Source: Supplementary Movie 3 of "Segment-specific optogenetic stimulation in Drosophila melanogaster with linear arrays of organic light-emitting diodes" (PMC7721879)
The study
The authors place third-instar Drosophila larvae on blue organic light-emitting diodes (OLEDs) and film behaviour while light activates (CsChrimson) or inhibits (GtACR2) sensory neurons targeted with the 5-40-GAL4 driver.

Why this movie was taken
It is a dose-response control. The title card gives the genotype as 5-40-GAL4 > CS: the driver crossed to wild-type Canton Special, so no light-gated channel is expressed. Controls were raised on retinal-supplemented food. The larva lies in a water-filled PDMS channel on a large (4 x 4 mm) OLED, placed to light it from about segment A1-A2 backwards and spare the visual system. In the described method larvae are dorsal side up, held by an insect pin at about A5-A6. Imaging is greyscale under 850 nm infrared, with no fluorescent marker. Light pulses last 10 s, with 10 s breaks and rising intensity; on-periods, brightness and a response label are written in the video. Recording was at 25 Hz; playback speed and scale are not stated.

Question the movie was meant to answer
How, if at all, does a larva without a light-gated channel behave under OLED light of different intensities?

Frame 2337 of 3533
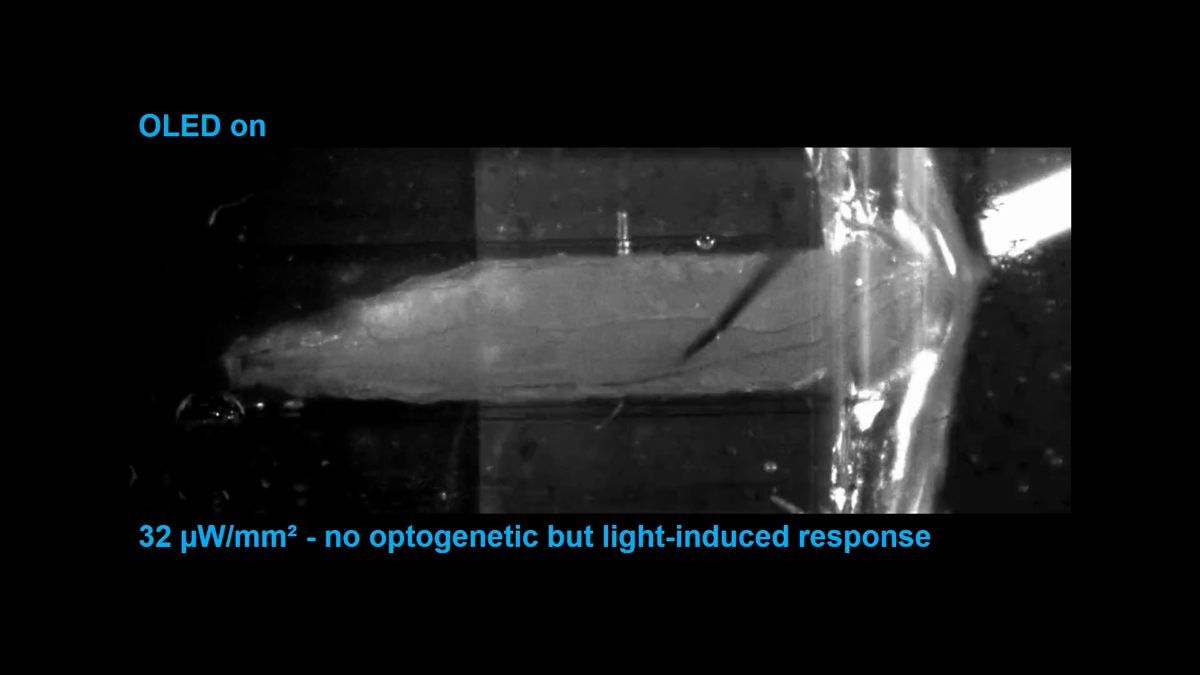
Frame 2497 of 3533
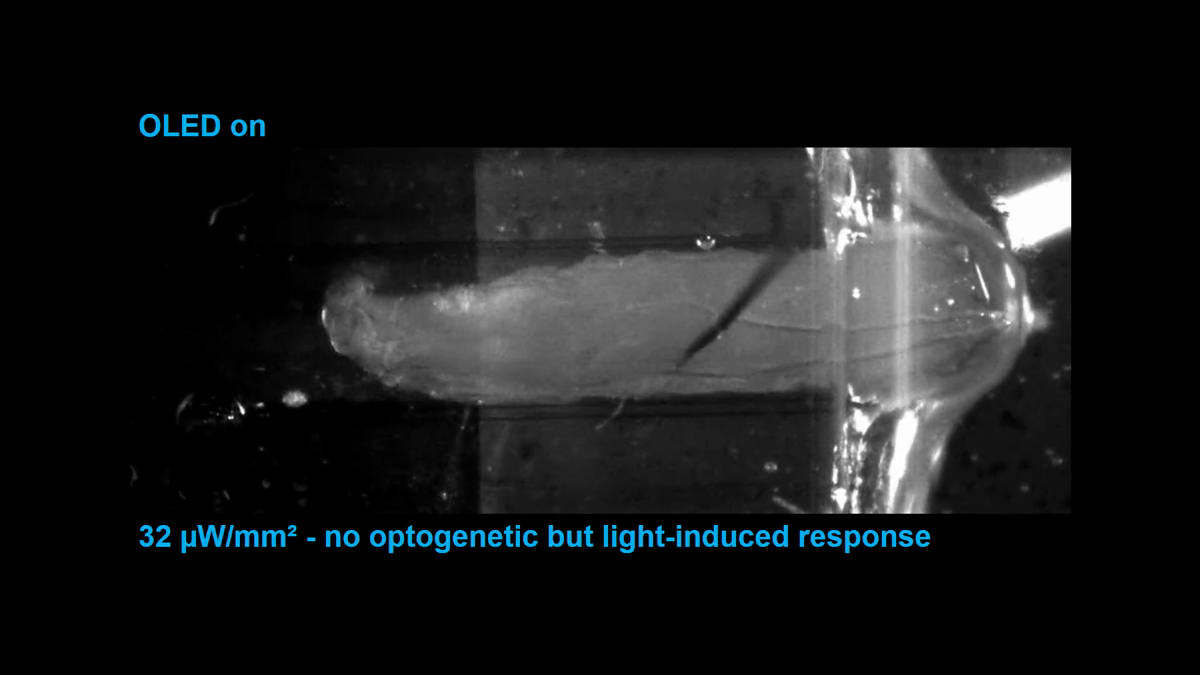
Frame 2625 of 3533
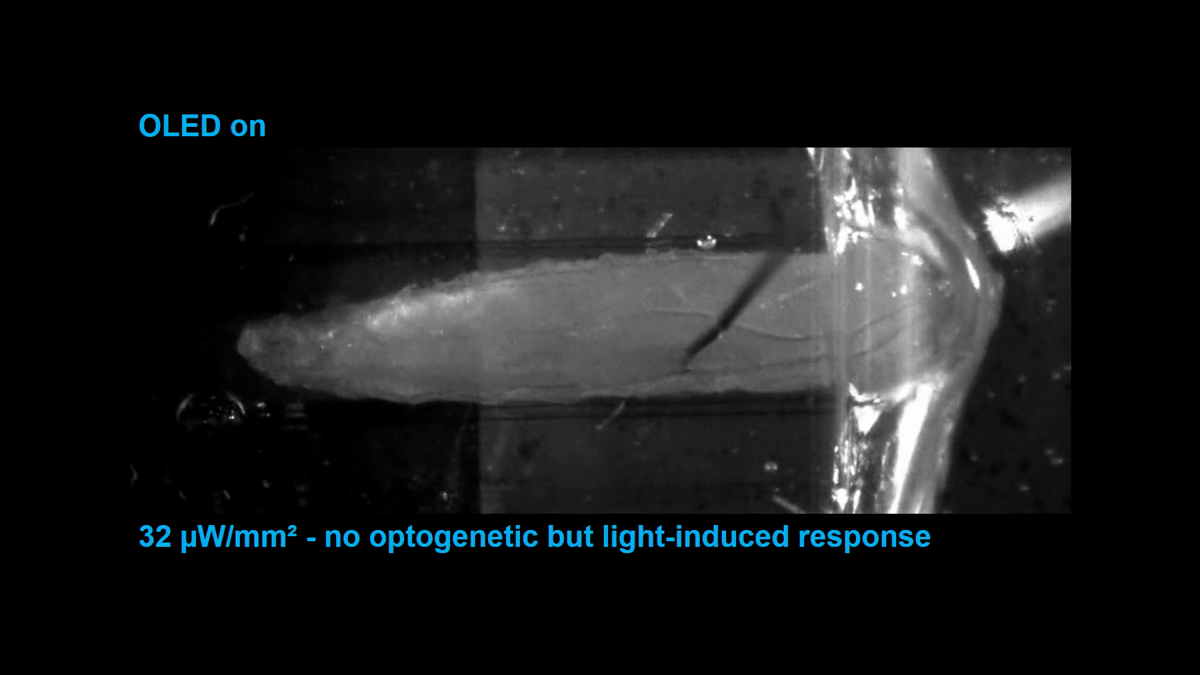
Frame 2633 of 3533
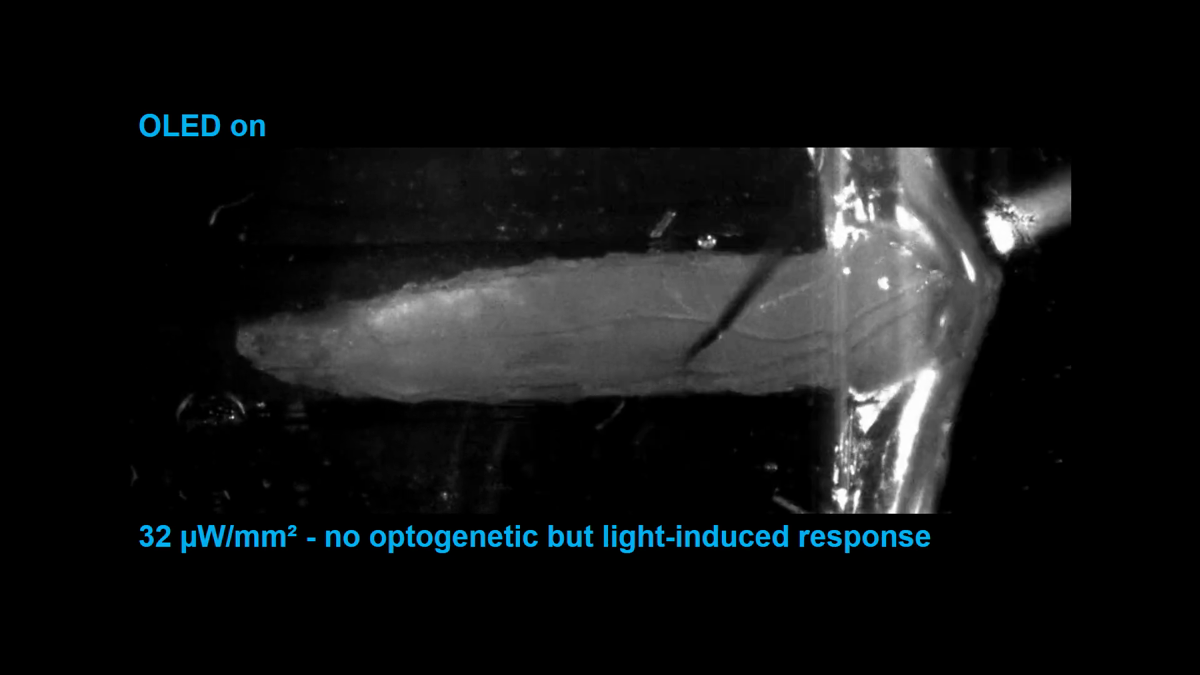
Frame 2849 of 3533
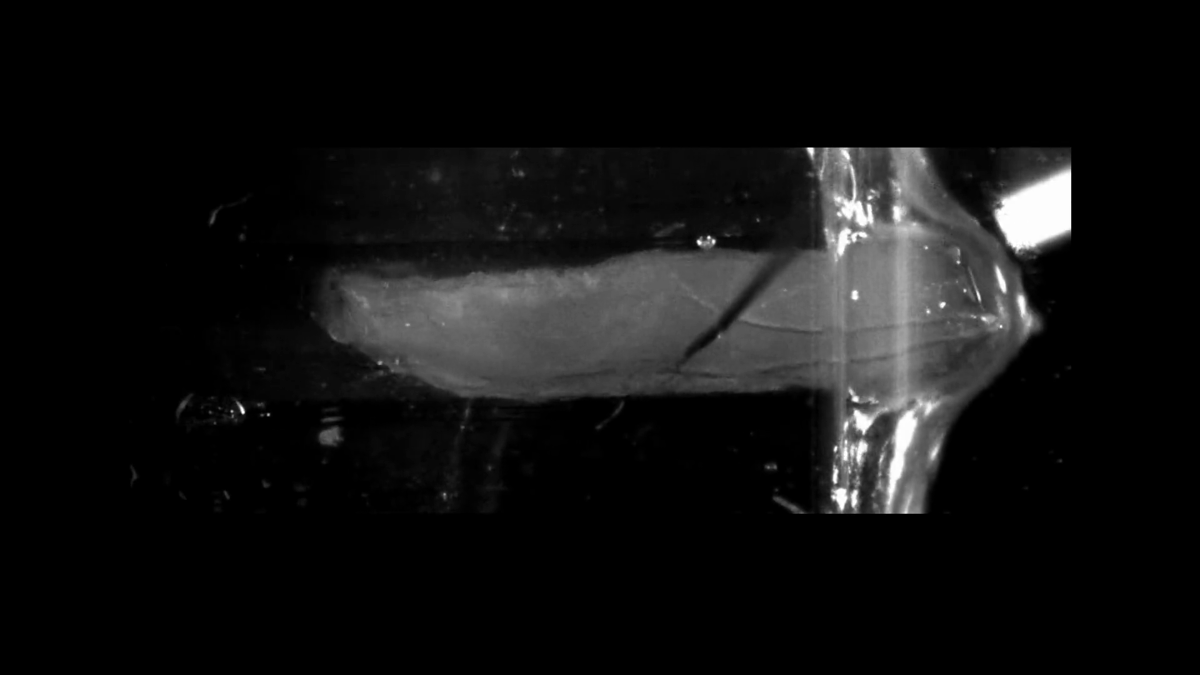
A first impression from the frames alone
Crawling rate ratchets up around bright pulses and does not reset in the dark. Strokes shortened slowly, from about 6 s to 4.5 s, in light and dark alike up to 15 µW/mm². They then dropped to about 3 s within the 32 µW/mm² pulse, stayed near 3.0 s in the following dark, reached about 2.2 s early at 61 µW/mm², and about 0.8-1.5 s afterwards. A direct photoreceptor drive would be expected to fade at light-off, so this looks more like a switch into a lasting aroused state. Warming, hypoxia, pin irritation and spontaneous state change are not excluded. It also means later doses in an ascending series are tested on a different behavioural baseline from the early ones.

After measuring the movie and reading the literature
Bright blue light leaves an unmodified larva crawling faster
A fly larva with no light-gated channel crawled gradually faster through the session, jumped to a quicker rhythm when bright blue light came on, and kept it through the next 10 seconds of darkness; the paper already plots this, very probably for this same animal, but the sharp jump stands out in only one of the four larvae that can be tested.

What cannot be tested comes first. Doses only rise, and no larva was filmed without light, so brightness, order and elapsed time cannot be separated. The one cross-animal test available went mostly against a sudden switch.

In the movie, a pinned larva without a light-gated channel crawls with strokes that shorten slowly from 6.4 to 4.6 s over 70 s, in light and dark alike. When 32 µW/mm² light comes on, the period drops to about 3.1 s within one stroke and stays at 3.0-3.4 s through the 10 s of darkness. A step on top of the trend fits best at that onset (x0.72, one animal). At 61 µW/mm² strokes shorten to 1-2 s and break into jerks. The first reader missed that the tail then lies nearly still for about 4-5 s before fast strokes resume.

The authors already plot this. Supplementary Fig. 4 draws the waves of eight such larvae through light and dark, and its caption cites this movie. Larva 7's waves match the movie to a median 0.12 s, so it is very probably this animal. Four of eight larvae crawl steadily enough to test. In 4 of 4, waves are shorter during 32 µW/mm² than in the dark before, and remain so in the dark after. But a step beyond the animal's own trend is clear in 1 of 4, larva 7; larvae 4, 6 and 8 are compatible with steady acceleration, and by wave-end interval larva 4 partly slows again in the dark.

The persistence needs no special state. Wild-type larvae given one second of noxious heat crawl 1.5 times faster and return to baseline only by 15 s (PMC3748116), longer than the dark break here. Driving class IV neurons at low rate also triggers fast crawling (PMC4786431). I therefore read larva 7's step as a light-triggered escape-crawl bout on a slow time-dependent ramp. The step and its 10 s persistence are seen; the light trigger, the neurons and the cause of the ramp are inferred. The authors propose class IV neurons and argue against heat, but eyes, scattered light and some warming stay open.

The other movies opened use channel-expressing larvae and cannot decide this. The useful remainder is a caution: in an ascending series, later doses meet a faster baseline. A sham series, a descending series and dark gaps above 30 s would test it. The finding is real in this animal, plotted in the source, and of low novelty.

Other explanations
Pure time-in-preparation acceleration (recovery from pin, irritation, hypoxia): fits larvae 4, 6 and 8 at 32 µW/mm², where no step beyond trend is detectable (3 of 4). Does not fit larva 7's step, whose best position is the onset itself. Also strained by the much shorter waves plotted after 61 µW/mm² in 4 of 4. About 0.15 as sole cause.

Lasting aroused or sensitised state beyond a normal escape bout: fits a stronger response at 61 and short waves after it, but higher dose predicts that too; dark interval too short; the tail pauses 4-5 s after the last pulse. About 0.1.

Warming by the OLED: authors' worst case 3.4 °C, comparable device 1.1 °C, argued to be gradual and cumulative. Larva 7's step within one stroke argues against it as trigger; no temperature was measured in this experiment in the passages read, and heat could add to the ramp. About 0.1.

Visual drive (Bolwig organs, scattered light): the head lies off the pixel, but scatter onto it was not measured here. Another route to the same bout; about 0.05, undecidable.

Tracking or playback artefact: rejected. Kymographs show the strokes at head and tail, and the authors' scoring of larva 7 matches my times to a median 0.12 s.

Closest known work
Nearest: PMC7721879 (source; opened), same experiment and very probably the same larva plotted in Supplementary Fig. 4. Left as new: only the explicit reading that quickening outlasts the 32 µW/mm² pulse and that dose and time are confounded; no new phenomenon.

PMC3748116 (opened by passages): wild-type larvae after 1 s noxious heat crawl 1.5 times faster, peak at 4 s, slow return by 15 s. Same outlasting fast crawl and similar fold change; differs in stimulus, single pulse, free crawling.

PMC4786431 (opened by passages): class IV neurons respond to blue light; opsin-driven low-rate firing triggers fast crawling. Same proposed route; differs in opsin use and in brighter native light (0.72 mW/mm²) for avoidance.

PMC13152156 (opened by passages): repeated nociceptor activation sensitises rolling through octopamine. Related to 'ratcheting'; differs in opsin drive during development and rolling readout.

PMC10409504 (opened by passages): stride period set mainly by the interval between waves; no light after-effect in the passages read.

PMC2711092 (abstract only): light lowers linear speed and raises pausing, the opposite sign.

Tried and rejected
Cross-larva step at 32 µW/mm²: significant in 1 of 4, so my earlier wording of a general light-triggered step was narrowed to one larva and its probability lowered. Best-fitting step times elsewhere: larva 6 at 84-85 s, larva 8 at 83 or 90 s (light on at 80 s), larva 4 at 42-43 s, before bright light. Bars were read by eye (about 0.3 s error) and four larvae is a weak test, so this does not show the step is absent.

Label-colour detection of light periods failed on the main movie; background brightness steps used instead. No usable no-light time control in Movies 1, 2, 5. Dim-light effect not relied on. Peak-finder values of 7.8 and 9.0 s after 95 s are jerks plus the tail pause, not strokes. Searches found no direct paper on dark carry-over in ascending-dose larval controls; only the first results of each were seen.

